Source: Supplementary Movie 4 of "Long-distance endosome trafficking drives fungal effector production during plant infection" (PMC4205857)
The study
The authors work with the corn smut fungus Ustilago maydis and ask whether movement of early endosomes (EEs) along its long hyphal cells matters for infecting maize. As a tool they built a synthetic protein, EAP, designed to anchor EEs to microtubules: a non-motile kinesin-1 motor head fused to an EE-binding Phox domain.

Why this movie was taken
It is a control for the specificity of EAP. It shows a hyphal cell expressing EAP (arabinose-inducible crg1 promoter; about 5 h induction in the matching figure). Three panels show the same cell: left, Rab5a (mCherry-Rab5a, marks EEs); middle, Kin3 (kinesin-3-GFP, a microtubule motor); right, merge (Rab5a red, Kin3 green). The methods say such recordings used photo-bleached apical parts of cells; which part was bleached here is not marked. Red arrowheads were added by the authors. The printed clock runs from 00.000 to 11.100, apparently seconds (about 0.15 s per frame). Scale bar 5 µm.

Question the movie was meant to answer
How do kinesin-3 and EE signals behave in a cell that expresses EAP?

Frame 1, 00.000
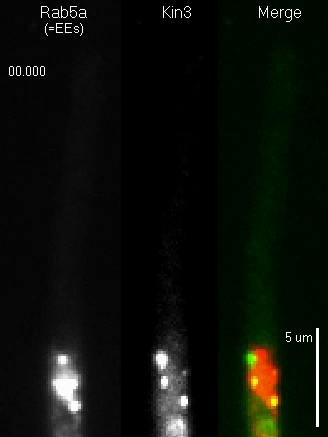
This is one hyphal cell of *Ustilago maydis*, a long tube with microtubules running along it as tracks. From other work in this fungus, kinesin-3 carries early endosomes toward microtubule plus ends and dynein brings them back, each endosome carrying about 3 to 5 kinesin-3 motors [PMC4148197]; endosomes normally shuttle over many micrometres at roughly 2 µm per second. EAP should interfere at the cargo: its Phox domain binds the endosome membrane, while its motor head grips the microtubule without stepping. The control asks whether EAP holds only the endosomes, or whether its locked heads also obstruct the track for kinesin-3 itself.

At the start, the Rab5a-marked endosomes are crowded into a cluster about 3 µm long, as expected if they are tethered, although a still cannot show that they are immobile. Kin3 is concentrated in a few bright spots in the same region. Two coincide with Rab5a, so motor is probably sitting on endosomes there, while the foremost lies at the cluster's edge with mostly Kin3 signal.

The cell ends in a rounded outline about 15 µm ahead of the cluster, probably the hyphal tip. The stretch between has almost no puncta of either marker and was probably photobleached. Its darkness therefore does not prove it lacks endosomes or motors, and the cluster's front edge may be partly the bleaching boundary; newly arriving signals should stand out there.

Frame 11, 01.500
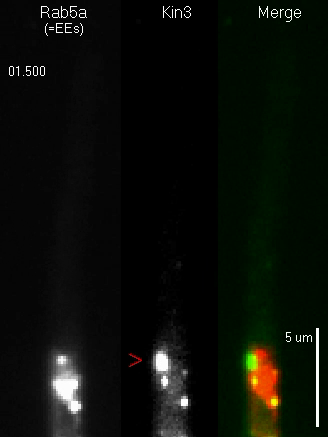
Kinesin-3 is moving through the endosome cluster while the endosomes stay put. A Kin3 signal appears level with the rearmost bright spot at about 0.75 s, passes the middle spot by 1.2 s and reaches the foremost one at 1.5 s, which now looks larger and elongated. That is roughly 2 µm in 0.75 s, about 2.5 µm per second, too fast and directed for simple drift and close to the motor-driven speeds known in this fungus. At least one track through the crowded region is therefore probably still usable despite EAP.

The Rab5a cluster keeps its shape and position, which supports tethering over this short time. The three brightest original Kin3 spots also stay in place, so some motor is probably held with anchored endosomes. Whether the moving motor carries its own endosome cannot be judged against such bright Rab5a signal. The Kin3 patch behind the cluster vanished within 0.3 s; its link to this traveller is unclear.

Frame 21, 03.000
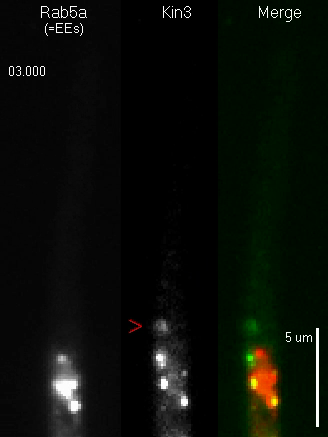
A kinesin-3 signal has separated from the anchored endosome cluster and continued along the hypha without detectable Rab5a. It first draws out from the foremost Kin3 spot at about 1.4 µm per second, then stalls about 0.8 µm ahead of it from roughly 2.1 to 2.55 s. It then resumes at about 2 µm per second, ending roughly 1.6 µm ahead of that spot. The pause could reflect an obstacle, a track switch or brief loss of grip; the frames do not distinguish these.

Beyond the cluster, a co-travelling endosome should stand out, and one arriving from the bright region should still fluoresce, so this motor probably runs without endosome cargo, although a very dim endosome or another cargo remains possible. The Rab5a cluster stays in place, as expected if EAP holds endosomes rather than blocking kinesin-3. Its front endosome dims by about a quarter between 1.8 and 2.55 s, but the rest of the Rab5a signal dims too, so bleaching or focus explains this better than endosome material leaving with the motor.

The foremost stationary Kin3 spot remains behind, so its earlier elongation was overlap with the traveller. It carries little Rab5a, so only the two rearward spots clearly support motor held on anchored endosomes. Very faint Kin3 spots also sit still about 3 to 4.7 µm ahead of the cluster, which suggests a little motor held further along the hypha.

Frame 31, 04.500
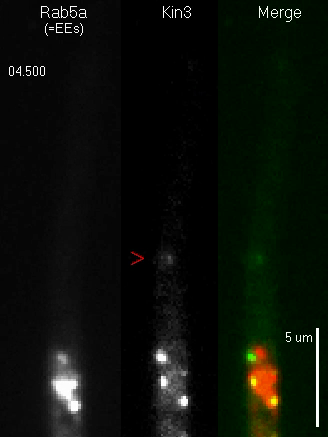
The kinesin-3 signal is now running without interruption along the hypha, away from the anchored endosomes. It covers about 3.4 µm in 1.5 s, a fairly steady 2.3 µm per second with no repeat of the earlier stall or reversal, and ends roughly 5 µm ahead of the foremost stationary Kin3 spot. This directed run indicates active stepping along a microtubule, probably toward its plus end, so EAP has not blocked this track for kinesin-3. At about 4.0 s it passes the place where one of the faint stationary Kin3 spots lay, about 3.7 µm ahead, without slowing, so whatever holds motor there does not stop this one.

No Rab5a signal accompanies the motor, and the endosome cluster and its three Kin3 spots stay put. Mammalian kinesin-3 is autoinhibited without cargo [PMC2661964], so this signal could be active motors without cargo, or motors on an unlabelled membrane. It is dimmer at the end and at times looks broad and ring-like; defocus probably explains this better than motor loss, and would also make a faint endosome harder to detect.

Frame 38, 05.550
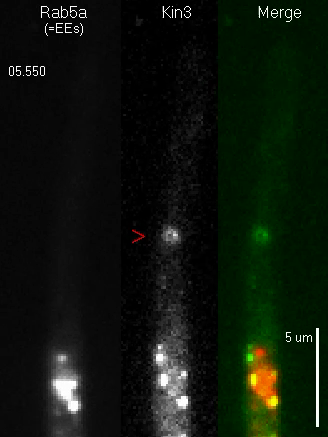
Kinesin-3 is still advancing away from the anchored endosomes, but more slowly. It gains about 1.2 µm in 1.05 s, roughly half its previous speed, with little progress from 5.1 to 5.25 s and again from 5.4 to 5.55 s. It now lies about 6 µm ahead of the foremost stationary Kin3 spot. The slowing may reflect brief pauses, drag from an unseen cargo, or travel partly out of the focal plane; the frames cannot separate these.

The Kin3 signal looks ring-like, about 0.8 µm across, while the spots in the cluster stay sharp. A track outside the focal plane explains this best, but motors around an unlabelled organelle remain possible. Its brightness varies along with the cytoplasmic haze, so it is not evidence of motor gain or loss.

Rab5a is still undetectable with the traveller, and the endosome cluster has not moved. The faint Kin3 spot about 3.7 µm ahead of the cluster is visible again behind the traveller, at the place it passed, so motor is probably held there rather than swept along. A small Kin3 signal just ahead of the foremost stationary spot might be another departing motor, but it has not clearly moved away.

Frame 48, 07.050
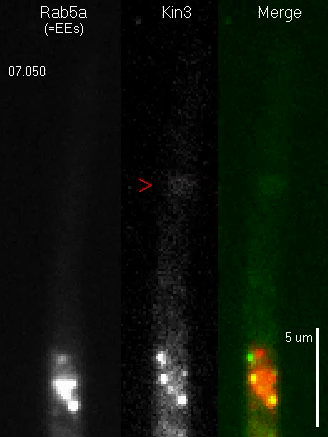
Kinesin-3 has resumed fast travel away from the anchored endosomes. It covers about 2.5 µm in 1.5 s, a fairly steady 1.7 µm per second without a clear stall or reversal, and now lies almost 9 µm ahead of the foremost stationary Kin3 spot. Its earlier slowing was therefore temporary, and the motor can make a long run in a cell expressing EAP.

The Kin3 signal spreads from a ring about 0.8 µm across to a faint patch of roughly 1.3 µm. This progressive spreading and dimming favours a track leaving the focal plane over motors coating an organelle. It also weakens the evidence that no endosome travels with the motor, because a faint Rab5a signal would now be harder to detect.

The Rab5a cluster and its three main Kin3 spots stay put. The small Kin3 signal just ahead of the cluster has disappeared. The faint Kin3 spot about 3.7 µm ahead stays at its place until about 6.5 s and then fades into the haze. It has not advanced like the traveller, so it looks like held motor and not a second departure.

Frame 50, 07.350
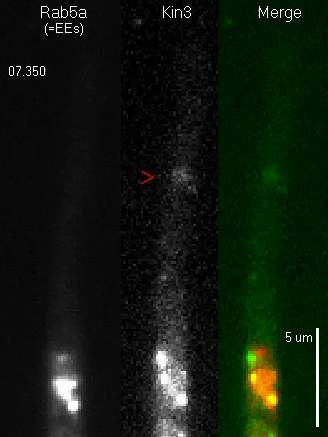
Kinesin-3 continues along the hypha while the endosomes stay anchored. It gains about 0.5 µm in 0.3 s, broadly in line with its previous run, and now lies a little over 9 µm ahead of the foremost stationary Kin3 spot. Most of the advance comes in the first 0.15 s, but the signal is too diffuse to call the smaller second step a pause.

The Kin3 signal has tightened from a faint patch into a more compact spot with a weak trailing edge. The spreading in the last note was therefore not a one-way loss of motor; the track has probably come back closer to focus. Its brightening is less informative, because the Kin3 panel brightens everywhere, even outside the cell. Rab5a remains undetectable beside this clearer motor signal, which modestly strengthens the case that no endosome travels with it.

The Rab5a cluster does not move. A faint Kin3 spot now shows about 4.1 µm ahead of it, slightly further along than the one that faded. It could be the same held motor after a small shift, or motor at a neighbouring site; a shift of 0.4 µm is far less than the traveller covered over the same time.

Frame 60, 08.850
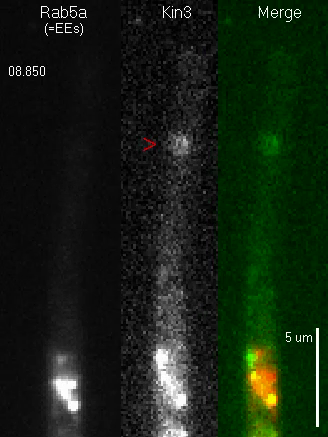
Kinesin-3 keeps moving away from the anchored endosomes, but its progress is again slower and uneven. It gains about 1.6 µm in 1.5 s, roughly 1.1 µm per second, and nearly stops between 7.65 and 7.8 s before advancing again. It now lies almost 11 µm ahead of the foremost stationary Kin3 spot. Brief pauses between bursts of stepping would fit, though the signal's blur makes small steps uncertain.

The traveller ends as a brighter patch about 1 µm across, still without detectable Rab5a. That strengthens the case for motor running without an endosome, although an unlabelled cargo remains possible.

The faint Kin3 spot about 4 µm ahead of the cluster now recurs at the same place throughout, so it is probably a small group of held or paused motors rather than a second traveller. It too lacks visible Rab5a, so stationary Kin3 need not mean anchoring to an endosome. The Rab5a cluster remains fixed.

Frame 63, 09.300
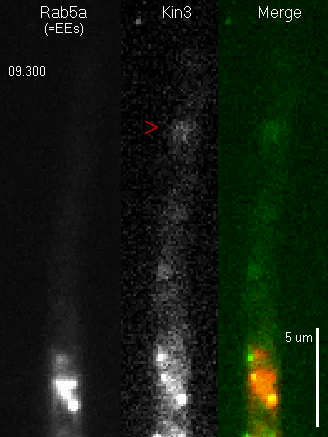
Kinesin-3 picks up speed again and keeps moving away from the anchored endosomes. It gains about 0.7 µm in 0.45 s, in similar forward steps that average roughly 1.6 µm per second, and now lies about 11.5 µm ahead of the foremost stationary Kin3 spot. The preceding slow phase was therefore another temporary interruption, and stepping resumes in the same direction, as expected if the motor is still engaged with a usable microtubule.

The traveller's Kin3 signal fades and spreads, but Kin3 also dims in the cluster and cytoplasm, so neither this nor the smaller-looking cluster spots shows motor detachment. Rab5a remains undetectable beside the traveller, though its blur makes this a weak test.

The faint Kin3 spot about 4 µm ahead of the cluster persists in place, supporting held or paused motor there. Another faint Kin3 patch, about 7 µm ahead, is too weak to call a second traveller. The Rab5a cluster stays fixed.

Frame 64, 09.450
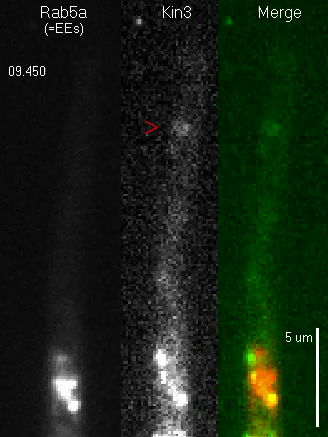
Kinesin-3 barely advances in this 0.15 s step: the travelling signal stays about 11.5 µm ahead of the foremost stationary Kin3 spot, where its recent speed would have carried it roughly 0.25 µm further. One such step is too short to tell a real pause from uncertainty in locating a blurred signal. The traveller has tightened from a diffuse patch into a more compact spot, so the spreading in the last note did not mean that the motor had come off its track. A shift back toward focus probably explains it. Rab5a is still undetectable beside this clearer signal, again favouring a motor running without an endosome.

The faint Kin3 spot about 4 µm ahead of the cluster has blurred into the cytoplasmic haze, which leaves open whether motor is still held there. The patch about 7 µm ahead is no more distinct. The Rab5a cluster remains fixed, and its Kin3 spots brighten in place, within their usual flicker.

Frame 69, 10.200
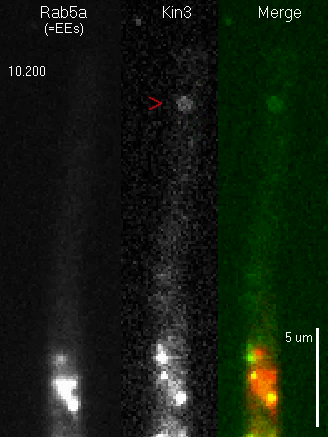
Kinesin-3 keeps running away from the anchored endosomes. It advances about 1.2 µm in 0.75 s, in similar forward steps averaging 1.6 µm per second, and now lies almost 13 µm ahead of the foremost stationary Kin3 spot. The near-stop in the last note was therefore brief at most. Since passing that spot at 1.5 s, the motor has averaged about 1.5 µm per second, pauses included, without a sustained reversal. That persistence fits processive stepping along one microtubule or overlapping ones, and shows that EAP leaves a usable route.

The Kin3 signal changes from a ring to a compact spot and back to a disc about 0.9 µm across. Such rapid changes again favour shifting focus over motors coating an organelle. Rab5a is undetectable even when the signal is most compact, so the motor probably carries no endosome.

The faint Kin3 spot about 4 µm ahead of the cluster reappears in place, supporting held or paused motor there; the patch about 7 µm ahead is no longer distinct. The Rab5a cluster remains fixed.

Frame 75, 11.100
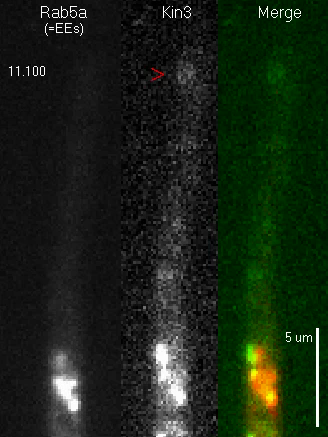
Kinesin-3 keeps stepping away from the anchored endosomes and almost reaches the end of the cell. It advances about 1.5 µm in 0.9 s, a fairly even 1.7 µm per second, and finishes about 14 µm ahead of the foremost stationary Kin3 spot, little more than 1 µm short of the rounded end, probably the hyphal tip. In this fungus microtubules are unipolar near the cell poles and antipolar in between [PMC5476193], so an uninterrupted run to the end fits stepping toward plus ends there. The signal sharpens into a compact spot until 10.65 s, then fades into a diffuse ring, again probably through focus. Rab5a is undetectable even while it is sharp, so this motor probably carries no endosome.

No Rab5a-marked endosome has visibly left the cluster in 11 s, although at normal speeds one could have crossed this whole stretch. That fits EAP anchoring endosomes while leaving at least one track open to kinesin-3. It is a single traveller, so whether EAP makes such runs rarer or slower remains unknown.

The Kin3 spot about 4 µm ahead persists in place. The cluster's Kin3 spots broaden and partly merge, but the empty background outside the cell has brightened too, so this is probably display scaling as fluorescence bleaches and not new motor recruitment.

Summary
In *Ustilago maydis*, early endosomes are known to shuttle along hyphal microtubules, driven by kinesin-3 and dynein [PMC4148197]. EAP should grip the endosome membrane with its Phox domain and the microtubule with a non-stepping motor head. Here, the Rab5a-marked endosomes stay in a cluster about 3 µm long from 0 to 11.1 s, as expected if they are tethered. Kin3 spots also stay in place there, and two coincide with Rab5a, so some motor is probably held on anchored endosomes.

One Kin3 signal moves through the cluster from about 0.75 s, passes the foremost stationary spot at 1.5 s, stalls just ahead of it (about 2.1 to 2.55 s), then runs on. It is 5 µm ahead at 4.5 s, 9 µm at 7.35 s and 14 µm at 11.1 s, averaging 1.5 µm per second with slower phases near 5.1 to 5.55 and 7.65 to 7.8 s. It ends little more than 1 µm from the rounded end of the cell, probably the hyphal tip. No Rab5a is detectable with it. Active stepping on a microtubule, probably toward its plus end, explains this better than diffusion.

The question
The movie answers this partly. In this EAP-expressing cell, endosomes are immobile over 11 s while kinesin-3 can still travel, apparently without them. The traveller is clear at 3.0 and 4.5 s and its long run shows at 7.35, 9.3 and 11.1 s, against an unchanged Rab5a cluster. Averaged along the run, any Rab5a signal with it is at most a few per cent of the cluster's faint front endosome. This supports EAP holding the cargo without blocking every track or disabling the motor.

It rests on one traveller in one cell. The paper's companion movie shows endosomes rearranging within a second in cells without EAP and staying put in cells with it, but it does not show kinesin-3, so normal motor run frequency and speed cannot be judged. A very dim endosome is not fully excluded, the cluster's front edge may be partly the bleaching boundary, and EAP itself is not labelled.

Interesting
First, kinesin-3 runs far without visible Rab5a. Motors may be active without cargo, although mammalian kinesin-3 is autoinhibited without it [PMC2661964], or they may carry another membrane. I am fairly confident that no bright endosome is present, but not which explanation holds. Co-labelling other organelles and imaging a cargo-binding mutant would test it.

Second, some stationary Kin3 has little Rab5a: the foremost spot, and faint spots 3 to 4.7 µm ahead from early in the movie, the most persistent at about 3.7 µm and, from 7.35 s, 4.1 µm. The traveller passes the 3.7 µm place without slowing. They could be motor stuck on microtubules or on dim or bleached endosomes. Confidence is moderate for the foremost spot and lower for the faint ones. Photobleaching recovery with labelled microtubules, with and without EAP induction, would help.

Third, the traveller alternates between fast and slow phases. Locked EAP heads, microtubule overlaps or opposing dynein could cause this. The early stall is clear; later slowing is less certain because of blur. Labelling EAP and microtubules, and comparing many runs with uninduced cells, would separate these causes.

